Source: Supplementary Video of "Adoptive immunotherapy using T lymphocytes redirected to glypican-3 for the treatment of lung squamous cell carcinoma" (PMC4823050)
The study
The authors engineer human CD4+ and CD8+ T cells with a third-generation chimeric antigen receptor (CAR) against the surface protein glypican-3 (GPC3), and test them on human lung squamous carcinoma cells in culture and in mouse xenografts.

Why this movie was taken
It is the live-cell time-lapse part of the in vitro cytotoxicity tests. NCI-H520 tumour cells, made to express GPC3 by lentiviral transduction (a mixed-clone population), are cultured with the anti-GPC3 CAR T cells at an effector-to-target ratio of 1:1. The movie is a single greyscale field that looks like transmitted light, with no fluorescence colour shown; no label tells the two cell types apart. There is no control panel, printed clock or scale bar, and the frame interval and total duration are not stated (190 frames).

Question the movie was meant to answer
How do the T cells and tumour cells behave towards each other in shared culture, and does the state of the tumour cells change over time?

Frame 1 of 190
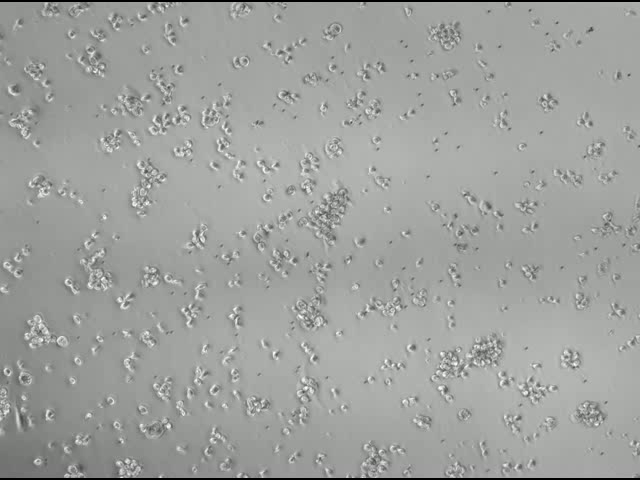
Two human cell populations share this dish: NCI-H520 lung squamous carcinoma cells forced to express GPC3, a glypican anchored to the outer membrane by GPI, and T cells carrying a CAR that recognises it. Because the CAR binds GPC3 directly, the T cells need no peptide-MHC on the tumour cell. From other work, engagement forms a synapse within minutes, and CD3ζ signalling with costimulation drives calcium entry, release of perforin and granzymes, cytokine secretion and later proliferation. The targeted cell then dies over tens of minutes to hours, typically by blebbing, shrinking or swelling. The movie asks whether such contacts form and whether tumour cells deteriorate afterwards; as a mixed-clone population, they probably differ in GPC3 level and so in vulnerability.

At the start, cells are mostly rounded and refractile, as single cells, short chains and compact clumps, with open space between them. Few look spread, so the tumour cells are probably still loosely attached. A few larger round cells, some with small cells against them, are likely tumour cells with T-cell contacts, but without labels the clumps could equally be H520 aggregates, activated T-cell clusters or mixtures. The tiny dark specks are probably debris. Contact is therefore plausible already, but killing cannot be judged from one frame.

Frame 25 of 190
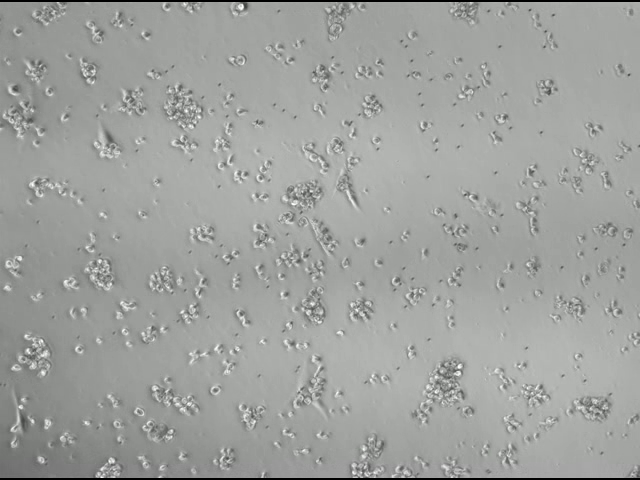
Cells are moving together and sorting into larger, tighter clusters, while some adherent cells become visibly stretched. Two neighbouring clumps fuse into one mass that keeps changing shape, and short chains nearby round up into compact balls. Such remodelling suggests actively crawling cells, probably T cells. CAR-GPC3 binding could hold them on tumour cells, but activated T cells also stick to one another through LFA-1 and ICAM-1, so clustering alone does not prove target recognition.

The central clump separates into a compact cluster and a spindle-shaped cell with small round cells along it; other elongated cells carry similar passengers. These are probably spread tumour cells with T cells attached, their tapered ends reflecting adhesion and actin-based pulling against the substrate. Some were probably hidden beneath clumps at the start, so my earlier idea that the tumour cells were mostly loosely attached may be wrong. No clear death is visible: contact appears to precede any obvious tumour-cell damage.

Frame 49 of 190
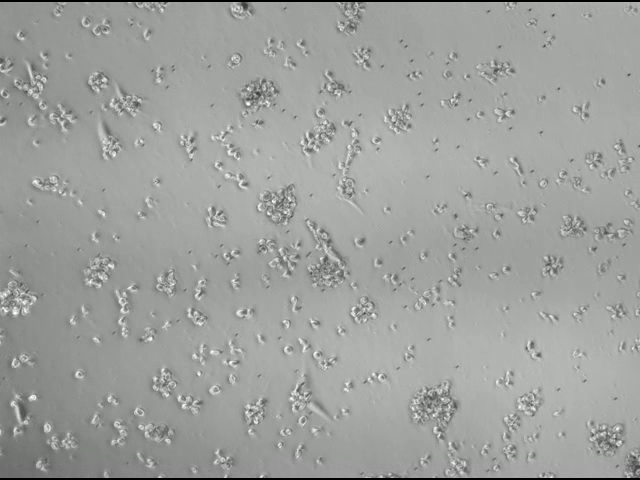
Free cells continue to gather into mobile clusters, while the spread, presumably tumour, cells stay anchored. Large clumps travel in different directions and keep changing outline as nearby specks on the dish barely move, so crawling by their members, probably T cells, explains this better than bulk flow. The large elongated clump rounds up into a compact mass, and smaller groups become rosettes of cells arranged like petals. Such a rosette could be T cells around a GPC3-bearing target, but homotypic T-cell adhesion could give the same shape.

Contact with the spindle cells is also growing: a dense cluster now sits at the lower end of the central one, and more tapered cells emerge from clumps nearby. This would suit T cells stopping on targets they recognise, although binding to CAR cannot be seen here. Most spindle cells still hold their extensions. One near the edge looks shorter and thicker, perhaps from loosening adhesion, but ordinary retraction would look alike. Killing remains unproven.

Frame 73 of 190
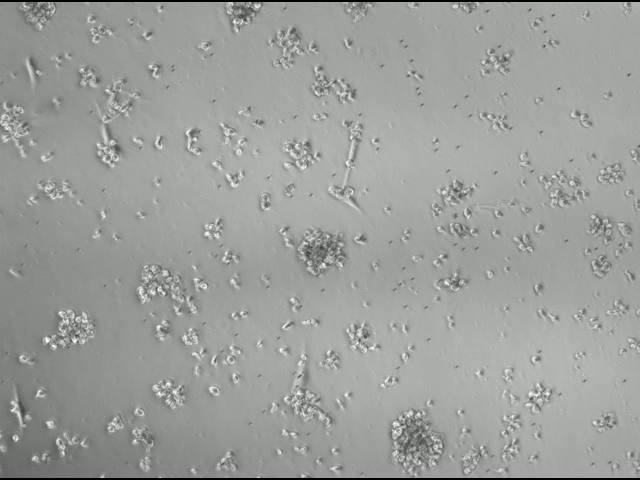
Clusters keep merging, and they also crawl onto and off the spread, presumably tumour, cells, so contact is dynamic rather than a permanent stop. A mass moves down onto the central spindle cell and its attached cluster, and they fuse into one dense round aggregate. The spindle's tapered upper end stays extended until the mass covers it, so burial is the simplest reading, though rounding up after injury is possible. The large lower aggregate also absorbs a neighbour, consistent with strong adhesion between activated T cells.

Other spindle cells lose passengers yet stay stretched. The one above the central aggregate now shows a long, mostly bare shaft, and one near the left edge has been largely vacated. The lower-centre spindle withdraws its lower process and bends, then stands as an upward shaft, so a process can be lost without the cell detaching. This weakens my earlier suggestion that T cells stop on targets: contact is often reversible.

One rounder, grainy body in the lower left, with small cells at its ends, abruptly shrinks and darkens, then draws out to a short taper. That could be an injured target, but re-spreading or a loosening clump would look alike. No unambiguous blebbing or lysis is visible.

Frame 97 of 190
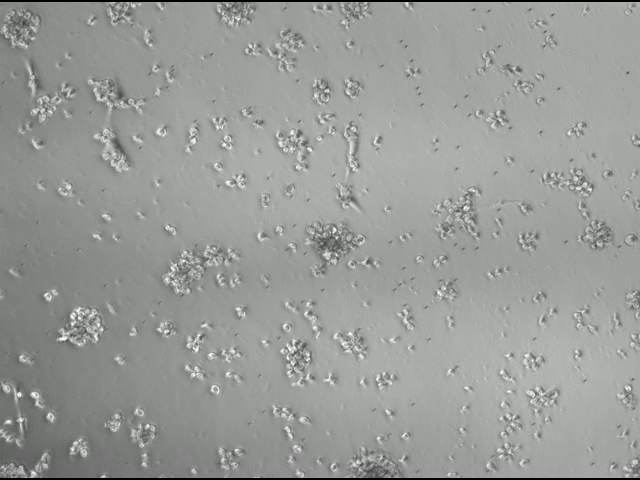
A spread, presumably tumour, cell rounds up and spreads again, probably by dividing. The lower-left spindle, with small cells on it, collapses between two frames into a round, ring-like body, stays round for about four frames, appears doubled, and then re-extends as a long shaft with a second short shaft beside its lower end. Animal cells normally release much of their adhesion and round up to divide [PMC10104879], so mitosis fits best, although transient detachment also produces rounding [PMC10165398]. Either way, losing the spread shape under attached cells was not death.

The lower-centre spindle keeps a faint shaft above its cluster, then loses it within one frame as the cluster jumps up over its place and compacts. A sudden release of adhesion would do this, after a lytic hit or by ordinary contraction, and burial is also possible; no blebbing or lysis is visible.

At the central aggregate, tapered edges briefly emerge from beneath, so the spindle there was still spread and hidden, at least at first. The spindle above it stays stretched with cells attached. Such unequal outcomes could reflect differing GPC3 levels or cell-cycle stage. Meanwhile the largest aggregate moves up, then down and partly out of view, showing that even big clusters, probably driven by crawling T cells, remain mobile.

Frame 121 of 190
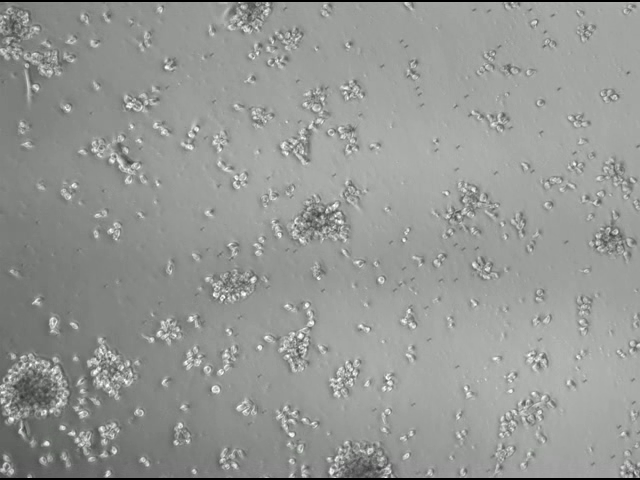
Several spread, presumably tumour, cells now lose their long shape, each abruptly, while clusters become fewer, larger and denser. The upright cell at upper left collapses between two frames into a round, ring-like body among its attached cells. This resembles the rounding of the lower-left spindle, so division or detachment is as plausible as a lytic hit; the thicker, bent cell just below it is a separate cell and stays spread. The spindle above the central aggregate stretches into a bridge down to a small spread cell beside the aggregate, releases its lower end, and soon collapses into a knot covered by small cells. A thin process from a cluster on the right also vanishes within one frame. Such sudden recoil means that adhesion gave way under tension, but does not show why; no blebbing or lysis is visible.

A large aggregate crawls in over the lower-left spindle; when it moves up, a tapered end shows beneath, so that spread cell is probably buried rather than lost. The uppermost-left spindle stays stretched as a cluster arrives at its tip. The aggregates' dark cores probably reflect many cell layers, not necessarily dead cells.

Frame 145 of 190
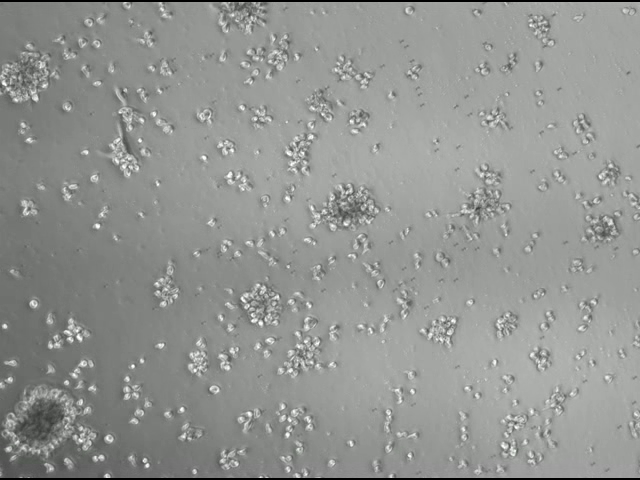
The presumed tumour cells prove alive and remodelling despite their attached cells. The thick, bent cell at upper left shortens beneath its cluster, then extends a long process upward and ends stretched, with small cells at both ends. Above it, a round, ring-like cell near where the upright cell had rounded up spreads into a short curved process. If it is that cell or its daughter, the earlier rounding was reversible, which weakens a lytic hit as its cause. Regrowing a process needs working actin and renewed adhesion.

Their neighbour nearer the edge keeps its shaft while a large aggregate fuses with the local cluster and crawls down over it. Its lower tip shows for a while below the aggregate and is then covered, so burial explains its disappearance better than detachment.

In the sparse upper right, one isolated small round cell swells slightly, splits into two, and the pair separates. Its size suggests a T cell, so some of that population is probably proliferating, as antigen or earlier activation would allow.

The lower-left aggregate, now the largest, absorbs the neighbouring cluster, first touching and then fusing, before moving down over the tapered process beneath it. No blebbing or lysis is clear, so killing remains unproven.

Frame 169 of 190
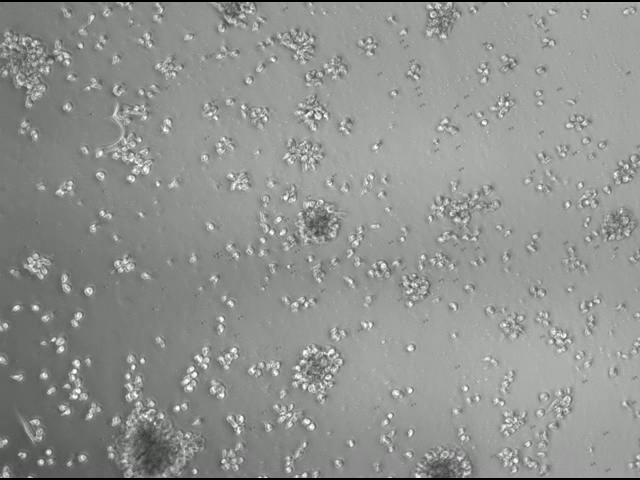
Presumed tumour cells have kept their spread shape beneath aggregates in two places. As the largest mass crawls away along the lower edge, it uncovers the lower-left spindle, still anchored and now showing two narrow shafts side by side, which fits two surviving daughters of the earlier probable division. Small cells then sit against them. At upper left, the aggregate over the edge cell briefly exposes a thin, anchored process with small cells at its tip, roughly where that cell's shaft had been, before covering it again. Both support burial rather than loss. Covering by many cells did not visibly destroy them, perhaps because they carry little GPC3, or because damage takes longer than this.

The upper-left cell stays attached but keeps remodelling. Its shaft branches into several processes, broadens, then draws into a thin, bowed strand between small cells; two overlapping cells may be involved. The short process above it retracts into a ball. Pulling by attached T cells and active migration both fit.

Clusters still exchange members. Two in the lower centre fuse and compact, whereas the central aggregate loosens, then tightens into a smaller ball with loose cells alongside, and its right-hand neighbour opens out. Consolidation is therefore reversible, not one-way as I implied. No blebbing or lysis is clear.

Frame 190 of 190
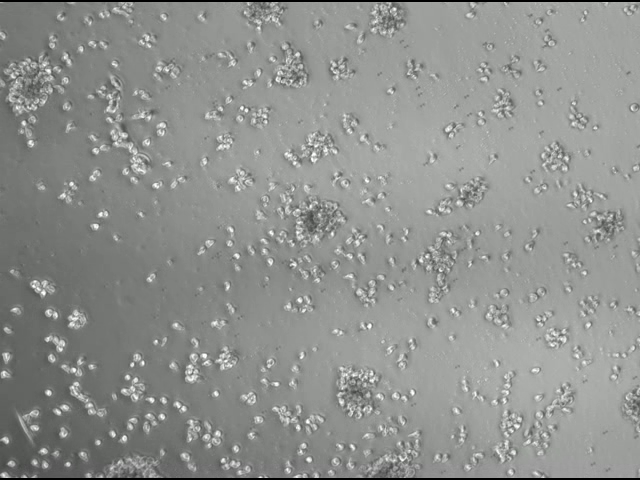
The upper-left cell, presumably tumour, spreads again before losing its clear outline. Its bowed strand broadens into an angular body with several processes, so it was still remodelling rather than failing. It then narrows to a dark shaft mostly hidden by a crooked chain of small cells; late injury is possible, but coverage would look alike. Just above it, the cell that had balled up flattens into a lens shape, another reversal of rounding. The lower-left site still holds slender, anchored shafts with small cells beside them.

Clusters stay mobile and change members. One rosette near the left edge crawls intact out of view, leaving behind a few small cells it had shed. Its neighbour drifts down and left toward those stragglers, loosens and reforms. No spread target is exposed where either had sat. This favours homotypic T-cell adhesion, though a rounded tumour cell inside cannot be excluded. Loose small cells are now more numerous, most clearly in the lower left, through shedding, arrival or division.

Overall, the movie shows repeated, reversible contact and unequal tumour-cell shape change, some of it rounding followed by re-spreading. Killing may contribute, but without visible blebbing or lysis, cell labels, a death marker or a control, these frames cannot establish it.

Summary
CAR T cells bind GPC3 on the tumour cell surface without needing MHC; in other work, this triggers perforin and granzyme release and target death. Here, cell identities are inferred from shape and movement. At frame 1, mostly rounded cells lie singly, in chains and in clumps. By frames 25–49, small motile cells, probably T cells, gather into rosettes and larger clusters, while spread, presumably tumour, cells become visible with small cells attached. From frame 49 to 121, clusters merge and crawl on and off these cells, and several spindle cells collapse abruptly or are covered. Loss of shape is often reversible: the lower-left spindle rounds up and re-spreads at frames 78–87, probably by dividing; a round cell at upper left spreads by frame 141; and buried cells reappear at frames 149–159. By frame 190, slender lower-left shafts and a remodelling upper-left group remain. Clusters still exchange members, with many small cells loose between them. Real times are unknown.

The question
The movie answers partly. It shows the behaviour fairly well: small cells attach to spread cells, gather into clusters and leave again (frames 49, 73, 97, 169). The state of the presumed tumour cells also changes. Of about seven clear spindle sites at frame 49, only the lower-left and upper-left ones are plain at frame 190. The lower-centre spindle (frame 89) and the one above the central aggregate (frame 117) are not clearly seen again, which fits CAR T attack on a population with mixed GPC3 levels. The central and edge cells were covered while still spread, and rounding for division, retraction or migration explains other changes. Survival under aggregates shows that contact is not uniformly lethal. Without clear blebbing or lysis, labels or a control, GPC3-specific killing is not established.

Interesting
First, the lower-left spindle rounds up, looks double and re-extends as paired shafts despite attached cells (frames 78–97), and two shafts remain after burial. I am sure of the rounding and re-spreading, fairly sure of division. Tumour cells can also recover from sublethal T-cell hits, dying when hits accumulate faster than repair [PMC8410835]. Labelled tumour nuclei with calcium and caspase reporters, with or without perforin inhibition, would separate mitosis, recovery and death.

Second, clusters fuse, loosen and crawl as units (frames 145–190), and rosettes leave no spread target behind. T cells may be holding one another through LFA-1 and ICAM-1, as activated T cells do in other systems [PMC6143661], perhaps limiting their access to targets. I am confident of the reversibility, moderately so of T-cell identity. LFA-1 blockade and T cells cultured alone would test this.

Third, isolated small cells roughly double in the lower left between frames 97 and 190, while one small round cell elsewhere divides at frames 121–136. Dispersal from aggregates and immigration could contribute as much as antigen-driven proliferation, so I am confident of one division but unsure of its share. Nuclear-labelled T cells, division-dye dilution and non-transduced T-cell controls would distinguish them.

